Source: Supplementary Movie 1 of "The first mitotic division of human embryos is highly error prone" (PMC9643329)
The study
The authors film chromosomes in living human embryos around the first mitotic divisions, using fresh zygotes from an egg-share-to-research programme and embryos deselected during fertility treatment.

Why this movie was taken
It is the example film of an egg-share embryo, 3247(iii), around its first mitosis. The mature egg was fertilised by injection of a single donor sperm and had two pronuclei. The zona pellucida was removed. DNA is labelled with SiR-DNA (2 µM, far-red) and imaged on a widefield microscope (×40 objective), so out-of-focus haze is expected. There is one greyscale panel, apparently with inverted contrast (stronger signal darker). Stacks of 60 planes, 1.5 µm apart, were taken every 10 or 15 min; which interval applies here, and whether frames are projections, is not stated for the movie. The clock appears to be hours:minutes; the first frame shows none and the last shown reads 07:45. No scale bar is visible; the paper gives a human zygote as about 115 µm across. The paper labels a polar body in the matching figure, but nothing is labelled in these frames.

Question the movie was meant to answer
How do the chromosomes and the cell change over time around the first mitosis, and when?

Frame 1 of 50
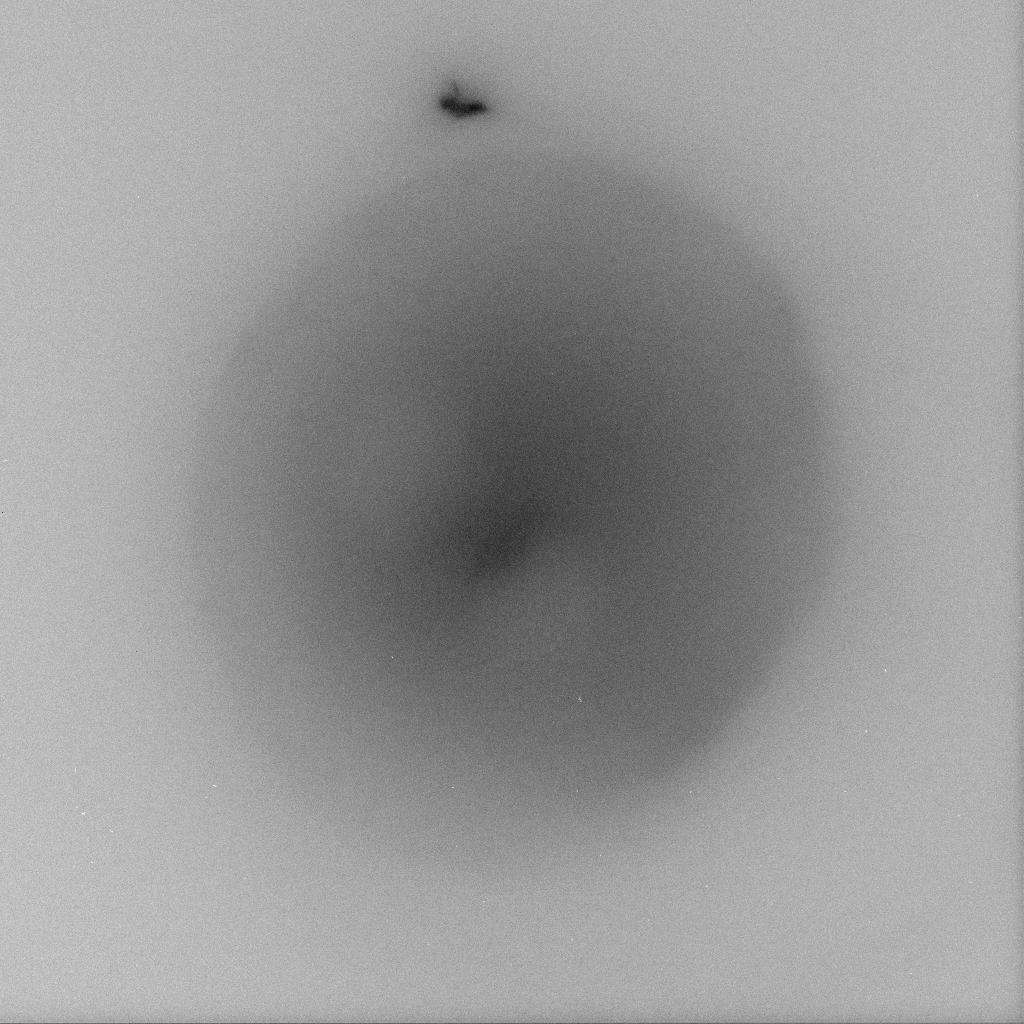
This is a one-cell human embryo, made by injecting a single sperm into a mature egg. The maternal and paternal genomes begin in separate pronuclei, which normally move together near the cell centre after replicating their DNA. At mitotic entry the chromatin condenses and the pronuclear envelopes break down. A spindle must then gather both sets of chromosomes, align them and pull sister chromatids apart before the cytoplasm cleaves. In other work on human zygotes, this first division is slow and error-prone. SiR-DNA reports where the DNA is and how compact it is, so the movie can time these steps, though it shows neither spindle nor envelope directly.

The zygote is still one large, round cell with no cleavage furrow and no resolved chromosomes. Its strongest internal signal is a blurred, oblique patch near the centre, lying between two paler, roughly rounded areas. These are probably the apposed pronuclei, with chromatin concentrated where they meet, as described in other human zygotes. That would place the cell before envelope breakdown, but out-of-focus haze leaves early mitosis possible. The small, sharp, intense body just outside the cell is probably compact polar body DNA, which would take no part in the division.

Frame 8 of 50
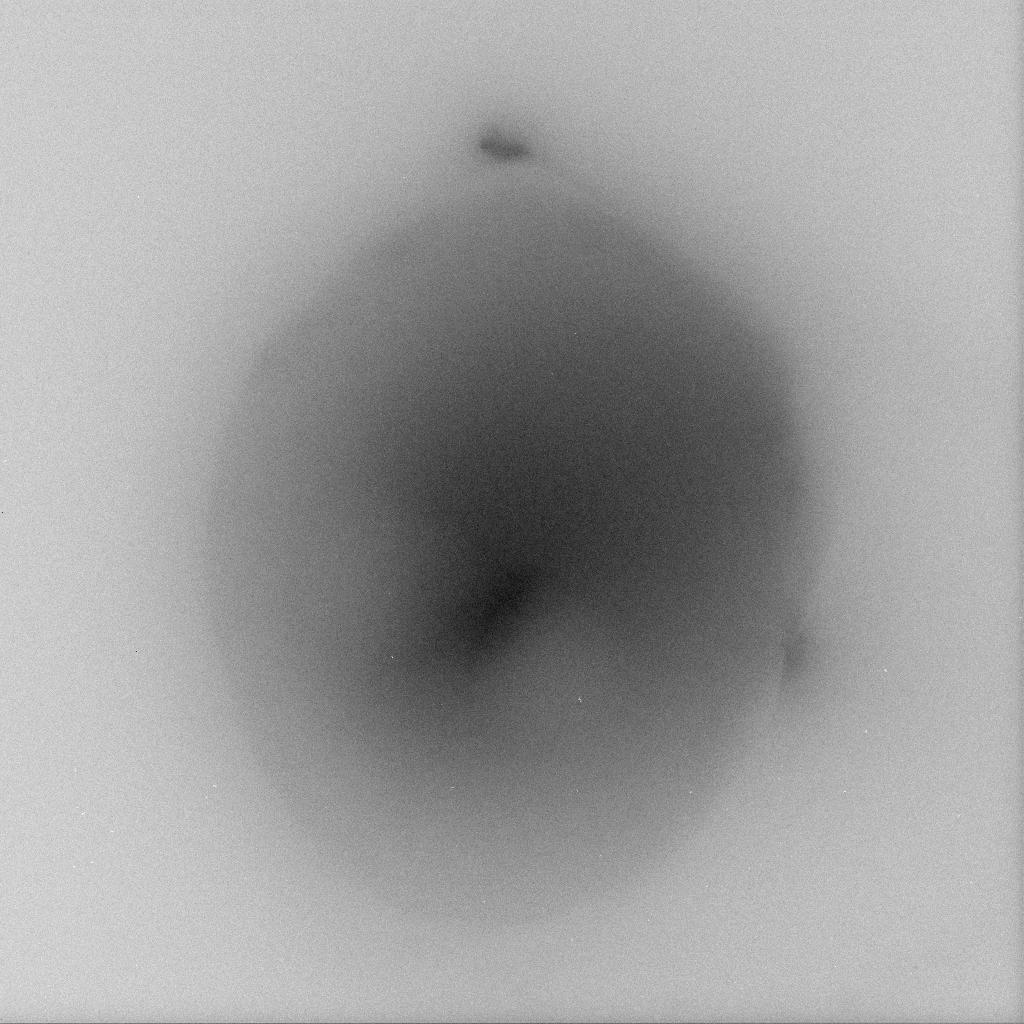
The zygote still appears to be before envelope breakdown, with chromatin concentrating where the two pronuclei probably meet. The central SiR-DNA patch strengthens and sharpens into a short oblique band, mostly by frame 5, then largely holds its form while tilting slightly steeper. A rounded paler area still borders one side, although the one opposite has become harder to make out. Persistent pale areas favour intact pronuclei over a metaphase plate, without proving it. Clustering and early condensation could both sharpen the band, but signal rises across the cell too, so continuing dye uptake probably contributes.

The cell becomes slightly narrower and more angular, tapering toward the presumed polar body, with no cleavage furrow. Without its zona, it may be deforming through cortical tension or simply shifting; the polar body's fading at the end is probably loss of focus. A faint small body also emerges at the cell's flank, possibly a second polar body or a fragment, and its DNA content is uncertain.

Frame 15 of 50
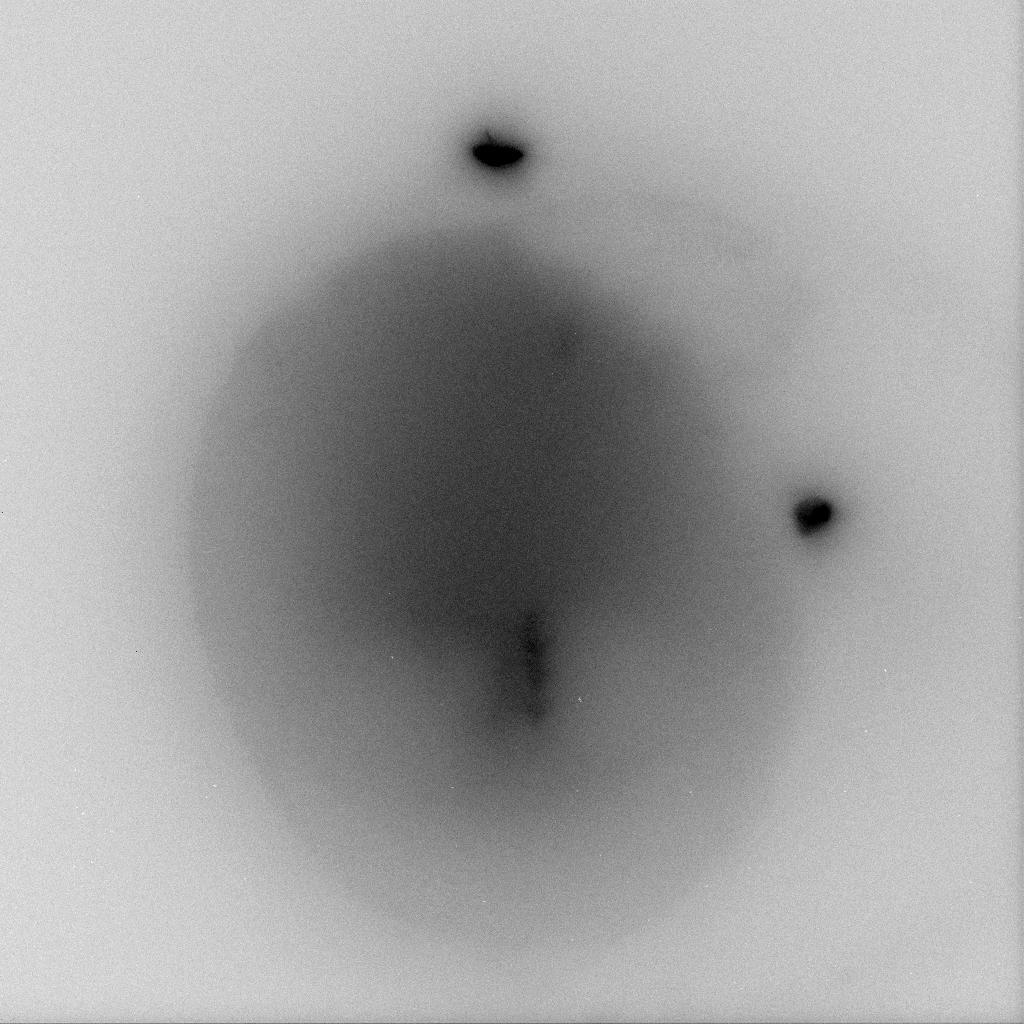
The zygote's pronuclei still appear intact and pressed together, while the chromatin between them becomes more compact. The central SiR-DNA band narrows by about a third, becomes slightly beaded and turns from oblique to nearly upright. A rounded pale area still lies on each side of it, and the pale areas turn with the band by about 40 degrees, so the pair seems to rotate as one unit. That favours chromosomes condensing along the pronuclear interface over a metaphase plate seen edge-on. The pair also sits farther from the cell's centre than before. There is no chromosome separation or furrow.

The flank body moves along the cell surface in the same rotational sense, so the zygote is probably rolling or being remodelled, although the other outer body hardly shifts. Both bodies strengthen, the flank one sharply by frame 13, probably from refocusing plus dye uptake. Their compact DNA now makes two polar bodies likely, fitting completed meiosis. Between them the cell's shoulder recedes, exposing a faint, thin-edged space. This could be polar-body cytoplasm, a fragment, or a gap beneath a residual coat.

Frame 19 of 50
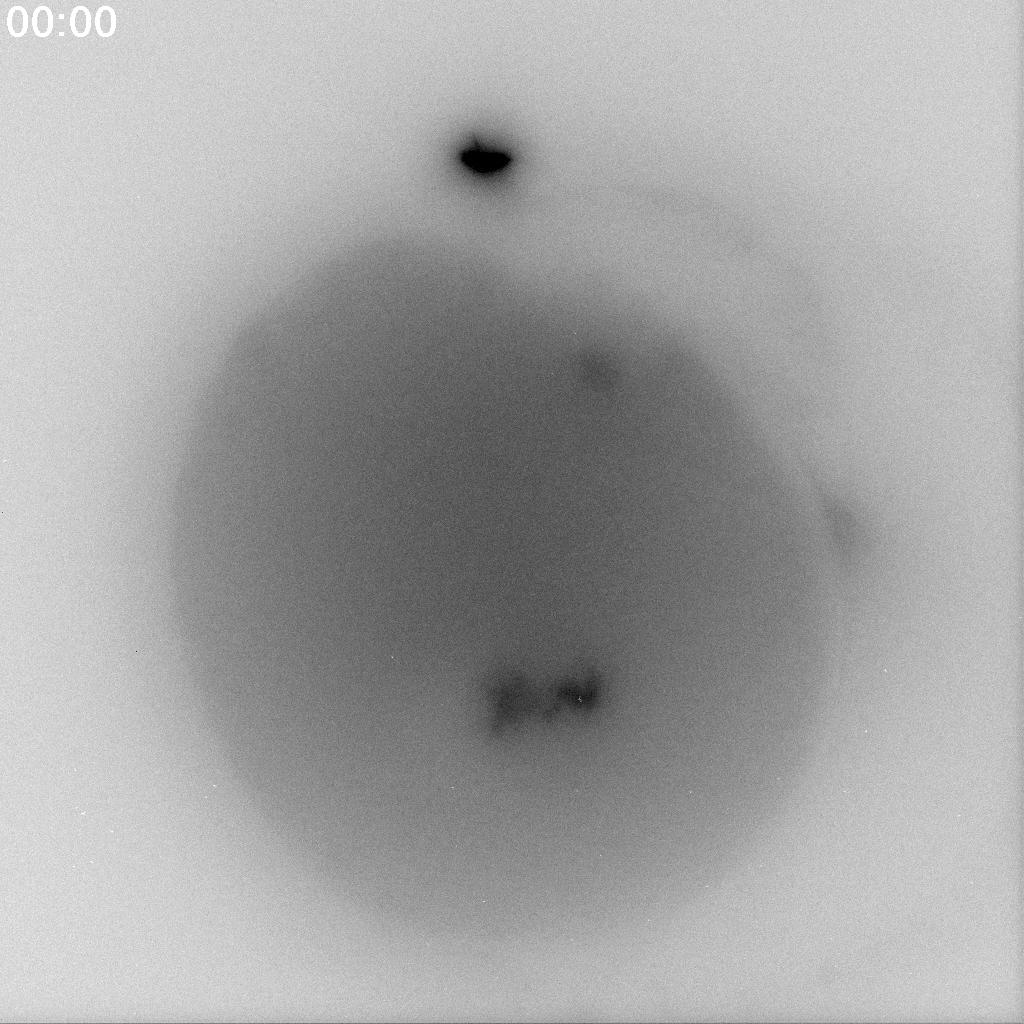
The zygote enters mitosis, and its two pronuclei appear to break down one after the other. Both rounded pale areas still flank the bending chromatin band at frame 17. By frame 18 the one nearer the flank polar body has nearly vanished and the chromatin has collapsed into a compact mass, whose faint tail curves along the surviving pale area. By frame 19 only a faint trace of that second area remains, and two irregular, touching clusters lie roughly crosswise to the old band. In bovine zygotes asynchronous breakdown is common, though with delays of only minutes (PMC8563290); here the lag is about one frame, and a tilt out of focus could exaggerate it. The clock starts at 00:00 here, perhaps because the authors set zero at envelope breakdown.

The more compact cluster lies on the side that broke down first, and the looser one beside the late pale area. They are therefore probably the two parental genomes, though which is maternal is unknown. They are too irregular and too early to suggest anaphase.

The cell widens by about a tenth, probably through mitotic rounding, without a furrow. The strong haze on one side of the chromatin also weakens, as if organelles gathered round the pronuclei were dispersing. The flank polar body fades, probably by leaving focus, and a faint spot near the cortex becomes clearer.

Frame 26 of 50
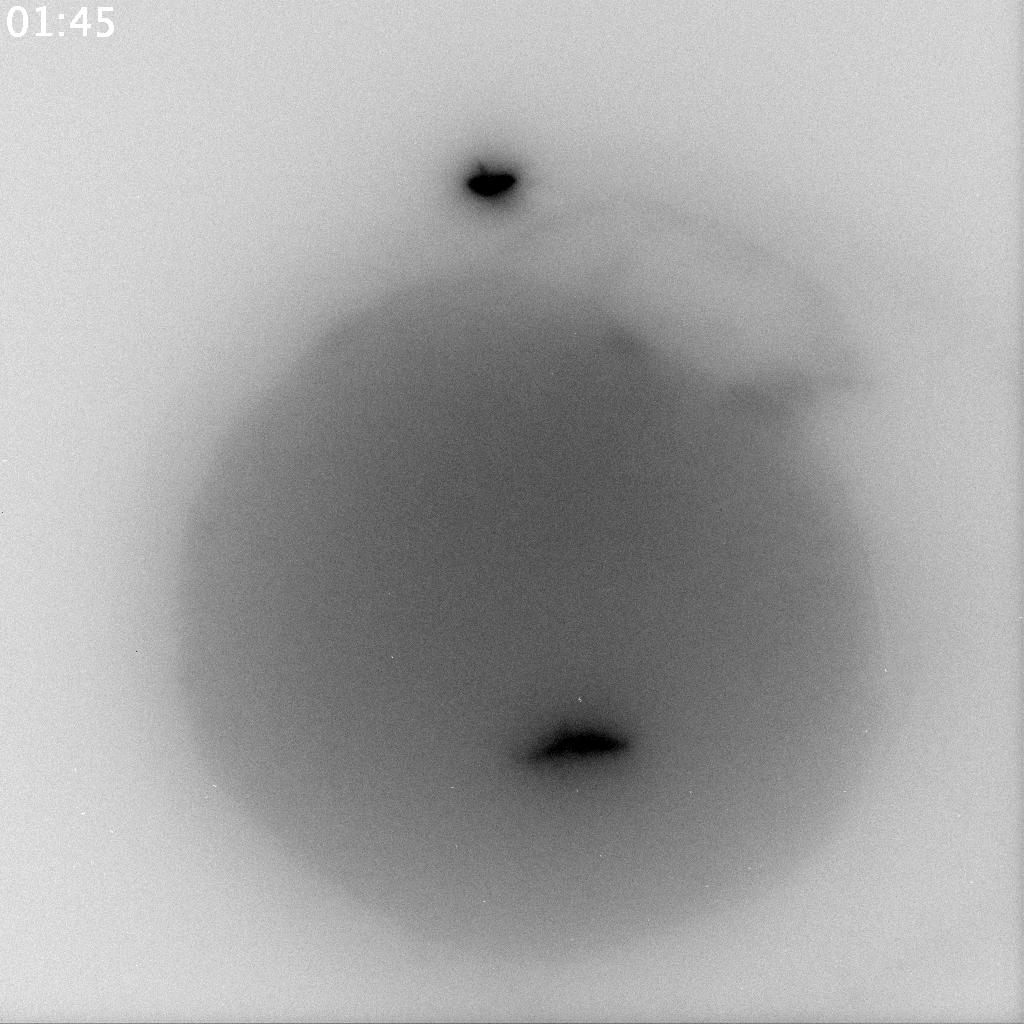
The zygote's chromosomes have congressed into what is probably a metaphase plate. The two clusters at 00:00 draw together by 00:15, when one is still looser than the other, and form one narrow, oblique band by 00:30. The last trace of pale pronuclear area is gone by 00:15. Most gathering therefore takes two frames, now clearly 15 minutes apart, close to the roughly 30 minutes in which the spindle completes in other human zygotes (PMC11199590). Spindle microtubules probably drive this, bringing both parental sets onto a common plane, though the spindle is invisible.

The band then persists for over an hour without separating and grows denser. It tilts a little more steeply until about 01:15, then swings back by about 20 degrees by 01:45, so the spindle or the whole cell is rotating. Continued alignment and compaction may explain the density, while the spindle assembly checkpoint could be delaying anaphase until kinetochores attach. The paler tapering end may hold less tightly aligned chromosomes, or simply tilt out of focus. The plate lies well off the cell's centre in this view.

The cell becomes rounder, consistent with mitotic rounding, with no cleavage furrow. The faint spot shifts to the cell's edge beside the thin-walled space, so it probably lies at the surface, perhaps as polar-body material or a fragment.

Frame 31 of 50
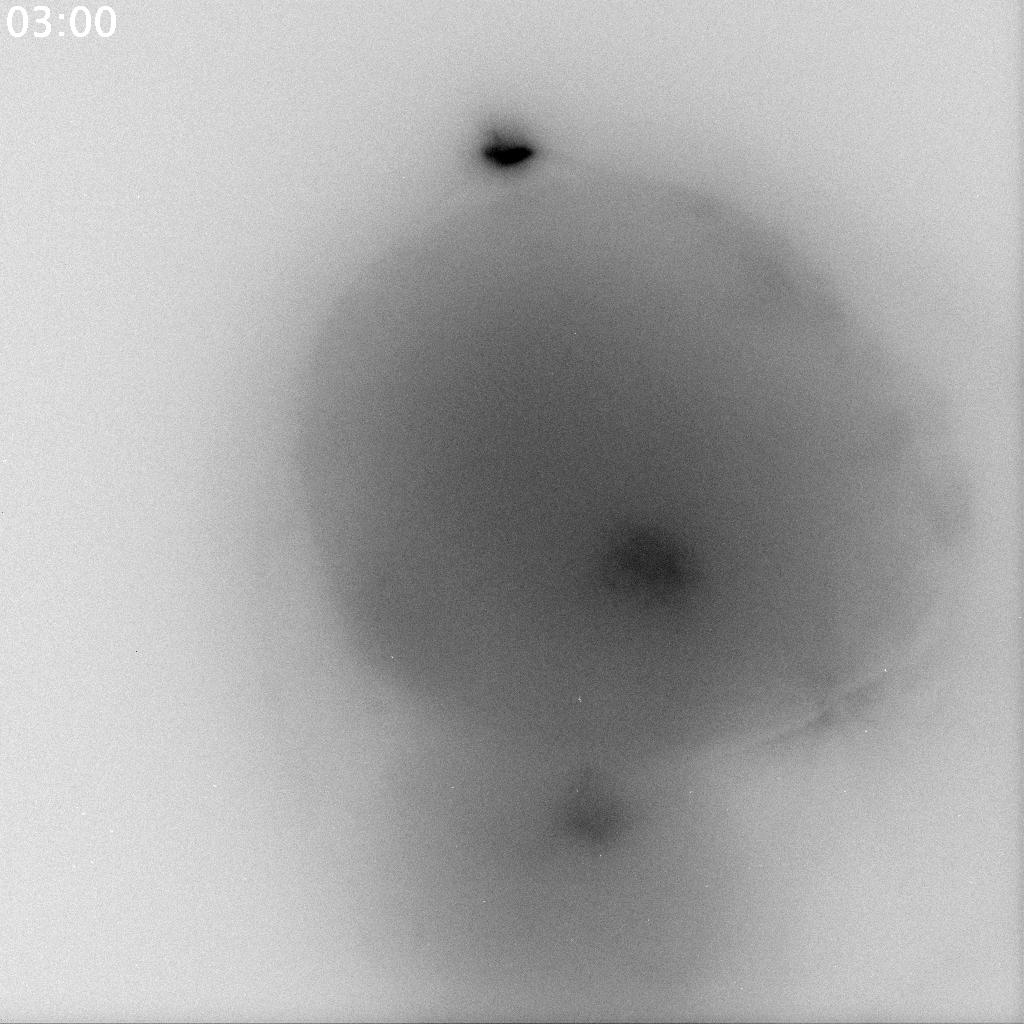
The zygote separates its chromosomes and begins to cleave. The single plate persists at 02:00, then splits into two closely spaced, parallel bands by 02:15, which strongly supports the metaphase reading. Anaphase therefore starts about two hours after the clock's zero, presumably when APC/C activation lets separase cut the cohesin joining sister chromatids. The sets lie about a seventh of a cell diameter apart by 02:30, over a fifth by 02:45 and over a third by 03:00. One set arches with its ends trailing toward the midzone and the other looks shorter, but their total signals are similar at 02:30 and 02:45. That argues against a grossly unequal split. No chromosome is clearly left behind, although haze could hide a small laggard.

The cell elongates along the separation axis by 02:30, and a furrow indents between the sets by 02:45, sharper on one flank. Counted from the clock's zero that is about 165 minutes, close to the mean of roughly 150-155 minutes from pronuclear breakdown to furrowing in other human zygotes (PMC11199590). By 03:00 it is a deep waist, probably driven by an actomyosin ring positioned by spindle midzone signals, and the larger daughter's edge can be followed across most of it. Final abscission is unproven. The daughter on the plate's side looks smaller, fitting the off-centre plate, but it is blurred and cut off.

As the larger daughter fills out, its surface meets the faint arc that bounded the space at its shoulder, so that arc probably lies outside the cell.

Both chromatin masses become paler and rounder, through early decondensation, defocus or both.

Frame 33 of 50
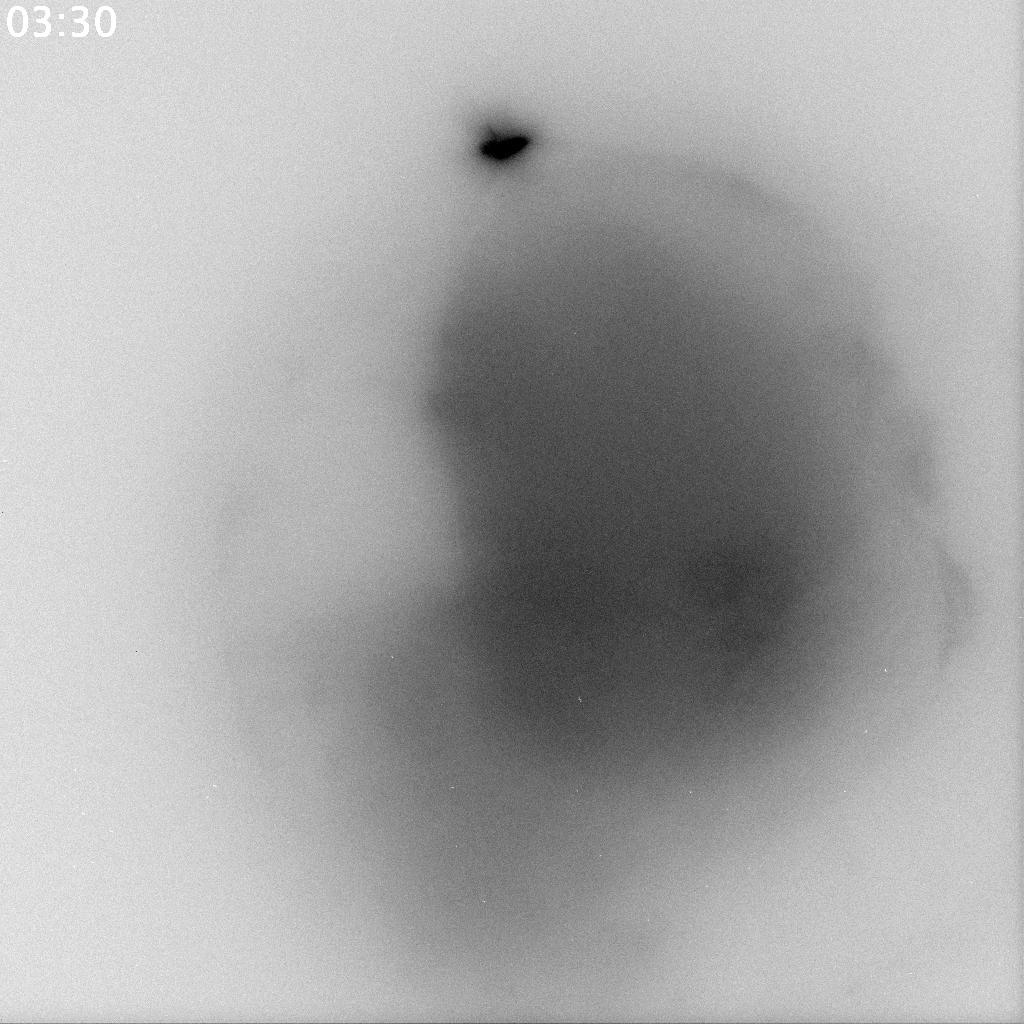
The two daughters are leaving mitosis while they change shape and position quickly. The in-focus chromatin mass broadens and pales at 03:15, then becomes a faint, uneven, possibly lobed patch by 03:30. The sister set is a faint smudge at 03:15 and can no longer be identified at 03:30. Decondensation and nuclear envelope reassembly, as Cdk1 activity falls, would fit. Defocus must contribute too, although the outer polar body stays sharp, so general dye loss or a whole-field focus shift is unlikely.

The larger daughter draws away from the embryo's outer outline on one flank. A narrow pale gap is already open there at 03:15, and by 03:30 it is wide, with the outline left behind. On the opposite side the outline continues the arc seen around the zygote's shoulder before cleavage, so it is probably an existing envelope such as a residual coat, and the pale gap is space beneath it. A new membrane bleb is less likely.

At 03:15 the larger daughter still shows a smooth, continuous edge facing its sister, which fits deep furrow ingression. By 03:30 the two overlap and that boundary is harder to follow, so abscission is not shown, but nothing clearly shows the furrow regressing.

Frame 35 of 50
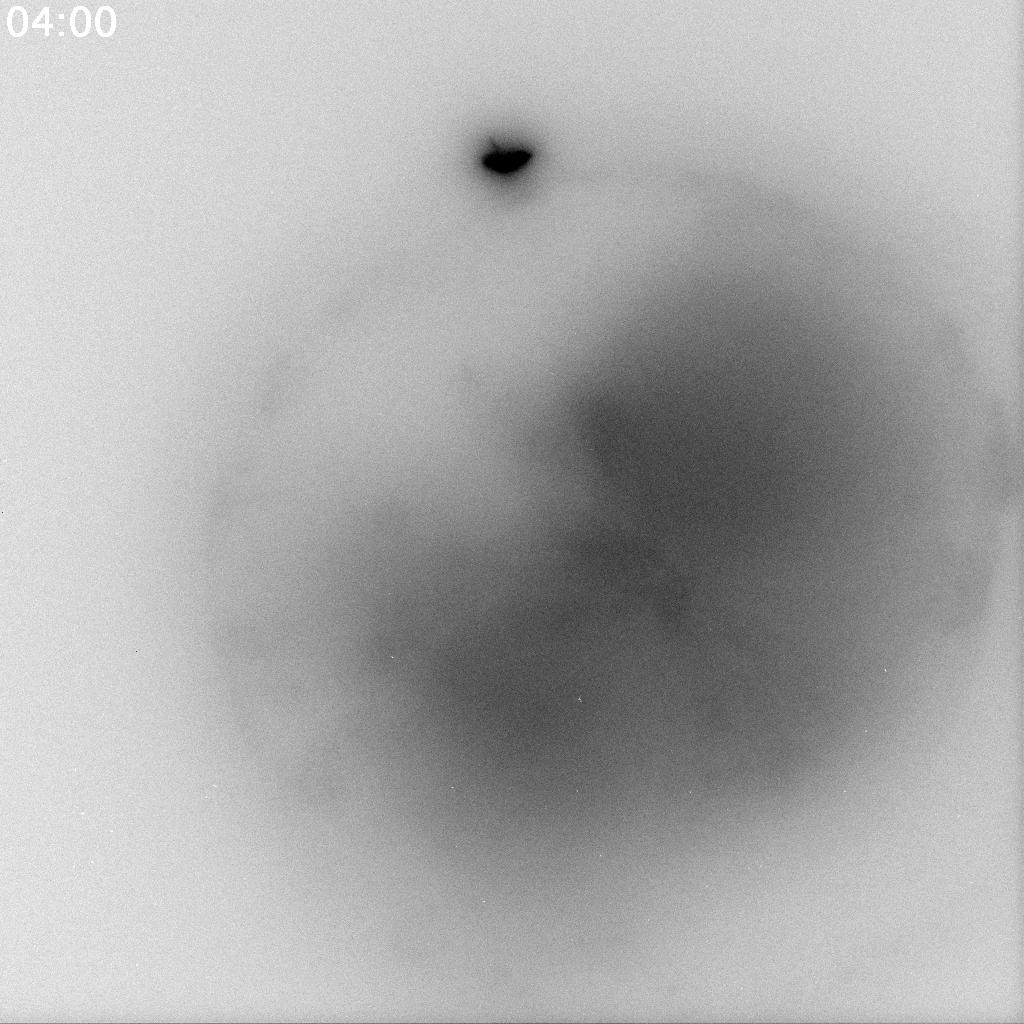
The embryo is still reorganising after cleavage, and its dense cytoplasm now lies in two blurred main lobes. The pale zone that cut into one flank narrows to a notch by 03:45. By 04:00 it is a broader, oblique cleft on the side facing the polar body, while the lobe across from it fills in. The lobe near the polar body rounds up with a smooth edge, and the chromatin patch lies outside that rounded part. The larger daughter may therefore be pinching temporarily into a DNA-free bulge and a part that holds its chromatin, or the daughters may be overlapping in depth as they roll.

A faint, patchy outline now encloses both lobes and the pale zone, with the sharp polar body at its outer edge. It runs on from the arc that bordered the zygote's shoulder before cleavage. This favours an existing envelope, probably a residual coat, with the daughters drawn in beneath it, although a thin membrane remains possible.

The larger daughter's chromatin does not vanish. It weakens to a diffuse patch that shifts away from the polar body through 03:45 and 04:00, as expected if it is decondensing while the cell turns, with defocus adding to the blur. A dense, ragged streak at the base of the cleft at 04:00 could be overlapping cortex, surface debris or chromatin. The sister's chromatin is not identifiable.

